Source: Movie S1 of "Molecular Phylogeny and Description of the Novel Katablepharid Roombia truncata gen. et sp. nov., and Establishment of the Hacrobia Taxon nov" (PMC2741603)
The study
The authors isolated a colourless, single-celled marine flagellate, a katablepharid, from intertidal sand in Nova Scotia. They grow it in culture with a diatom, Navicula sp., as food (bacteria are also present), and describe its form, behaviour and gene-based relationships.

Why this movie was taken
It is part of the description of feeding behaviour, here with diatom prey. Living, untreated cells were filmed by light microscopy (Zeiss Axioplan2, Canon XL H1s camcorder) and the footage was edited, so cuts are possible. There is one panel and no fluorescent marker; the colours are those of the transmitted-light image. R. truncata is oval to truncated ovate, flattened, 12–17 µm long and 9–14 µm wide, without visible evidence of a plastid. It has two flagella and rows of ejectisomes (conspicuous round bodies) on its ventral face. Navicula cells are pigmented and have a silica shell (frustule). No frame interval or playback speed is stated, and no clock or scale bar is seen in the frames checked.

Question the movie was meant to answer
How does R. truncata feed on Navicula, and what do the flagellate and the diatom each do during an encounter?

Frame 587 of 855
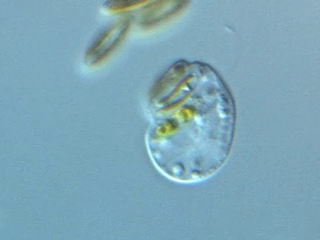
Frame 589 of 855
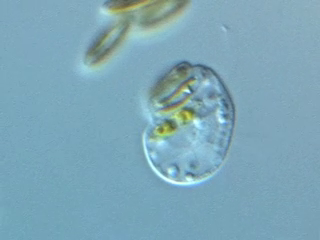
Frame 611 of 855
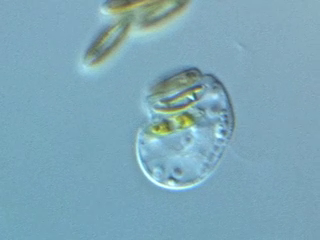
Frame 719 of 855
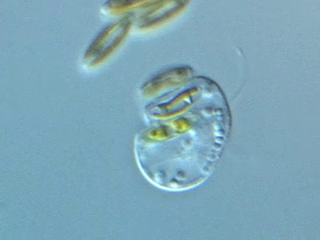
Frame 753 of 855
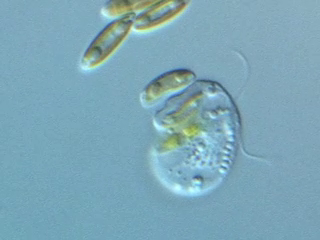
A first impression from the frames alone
A rim spanning two diatoms may be withdrawn from the outer one, leaving only the inner one enclosed. At 513 and again at 635-659 a pale rim seems to run from the predator's margin around the free ends of both diatoms. By 708-733 a gap separates the diatoms, and the rounded lip borders only the inner one. My notes read the outer cell as simply lying alongside. The sequence also fits a feeding cup that first took hold of both cells, then slipped off one, which would be aborted or selective ingestion. Changing focus and blur around the outer cell could mimic a shared rim, so partial engulfment of the outer cell is an inference.

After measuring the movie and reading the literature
Predator keeps one diatom, its neighbour peels away
In one filmed encounter a flagellate swallowing one of two diatoms lying side by side parted from the second one, but the film cannot show whether it had ever wrapped that second cell.

The test that would decide the claim, predator membrane around the outer diatom, cannot be made: the film has no label and no z-stack, and shows one encounter with paired prey.

Roombia truncata swallows whole diatoms by wrapping flexible cytoplasm from its left anterior corner. In the second clip two Navicula cells lie parallel there. The first reader proposed a cup that held both, then slipped off one.

The parting is real in this 1 of 1 encounter. In kymographs fixed on the inner diatom, the outer cell's edge stays at 3-6 px until 699, then lies at 10-15 px by 707-739. Frames 659 and 733 have similar focus on the diatom raft, yet the gap is closed in one and open in the other. It begins abruptly at 703, with raft and flagellum continuous, so an edit is unlikely. Until then both diatoms move together.

Whether the predator had wrapped the outer cell is unresolved. Against wrapping, the bright edge at its free end keeps its strength after parting, 27.5-45.9 grey levels against 25.7-34.3 before, and an untouched raft diatom carries a stronger one, 56-65. Close-ups after parting show the outer diatom with its own pale rounded cap. Its other end lies outside a notch in the predator's margin in most focused frames, and a lip line already runs between the diatoms at 603-611.

Two results go the other way. At 513-525 the bright edge runs unbroken from the lip to the outer diatom. And the lip line recedes slowly, 8.75 px at 619 to 3.75 px at 701, in a measure that recovers artificial shifts of 2-5 px; focus does not follow the same course. There is no jump at release, so this may be the lip tightening around the inner diatom, the cell tilting, or cytoplasm drawing back. A further profile, of rim distance from pigment, failed its control and is set aside.

I favour an outer neighbour stuck or pressed alongside and peeled off while the inner cell was enclosed. Adhesion, sister origin and cause of release are untested.

The paper's feeding text and Figures 1-4 do not report it; Figure 4a uses the single-diatom clip. Movie S2 has no such encounter. The nearest opened work is Dictyostelium with two-lobed yeast, where cups retract, release, or keep one part. What remains new is one unlabelled case in another predator, so interest is modest.

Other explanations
1. A cup partly held both diatoms and drew back from the outer (about 0.2). For: unbroken bright edge at 513-525; joint motion; slow lip recession before release. Against: the lip does not jump at release, the outer cell keeps its cap, and the lip line already lies between the two cells at 603-611. A thin membrane outside the focal plane is not excluded.
2. Separation is only a focus change (about 0.03). Against: similar-focus frames 659 and 733 differ; the displacement persists.
3. Hidden edit at 703 (about 0.04). Against: raft and flagellum continuous; only every second frame was decoded.
4. The outer diatom left by its own gliding (about 0.08). Against: its centroid stays within several px from 733 to 855. A brief active movement at 703-725 is not excluded.

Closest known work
PMC3022777 (passages opened), nearest: Dictyostelium meeting two-lobed budded yeast may stall at the neck, sever and ingest one part, or retract and release the particle. With two separate particles, one cup can retract while the other completes. Same: a double target, one part kept or the particle released. Differs: labelled actin and directly seen cup retraction there. Left as new: one unlabelled example in a katablepharid with a diatom pair.
PMC2741603 (opened, source): whole-diatom engulfment and sequential uptake; no release.
PMC10504301 (passages opened): a dinoflagellate choosing diatom species before ingestion; not adjoining cells.
PMC4971089 (passages opened): Develorapax engulfs large prey and tries to engulf bacterial aggregates; no release of paired prey in those passages.
PMC5897098 (not opened): incompletely sealed phagosomes on hyphae.

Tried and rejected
Colour segmentation merged the outer diatom with predator contents before about 733. Inner template tracking was unreliable after about 725. Pigment width failed at 525. The axial rim profile failed its raft control and is not used. Focus change and an edit were tested as causes of the gap and disfavoured. An earlier statement of mine that the lip did not retreat was too strong and is withdrawn. Nine searches found no katablepharid report of paired-prey release; they cover openly licensed titles and abstracts only.

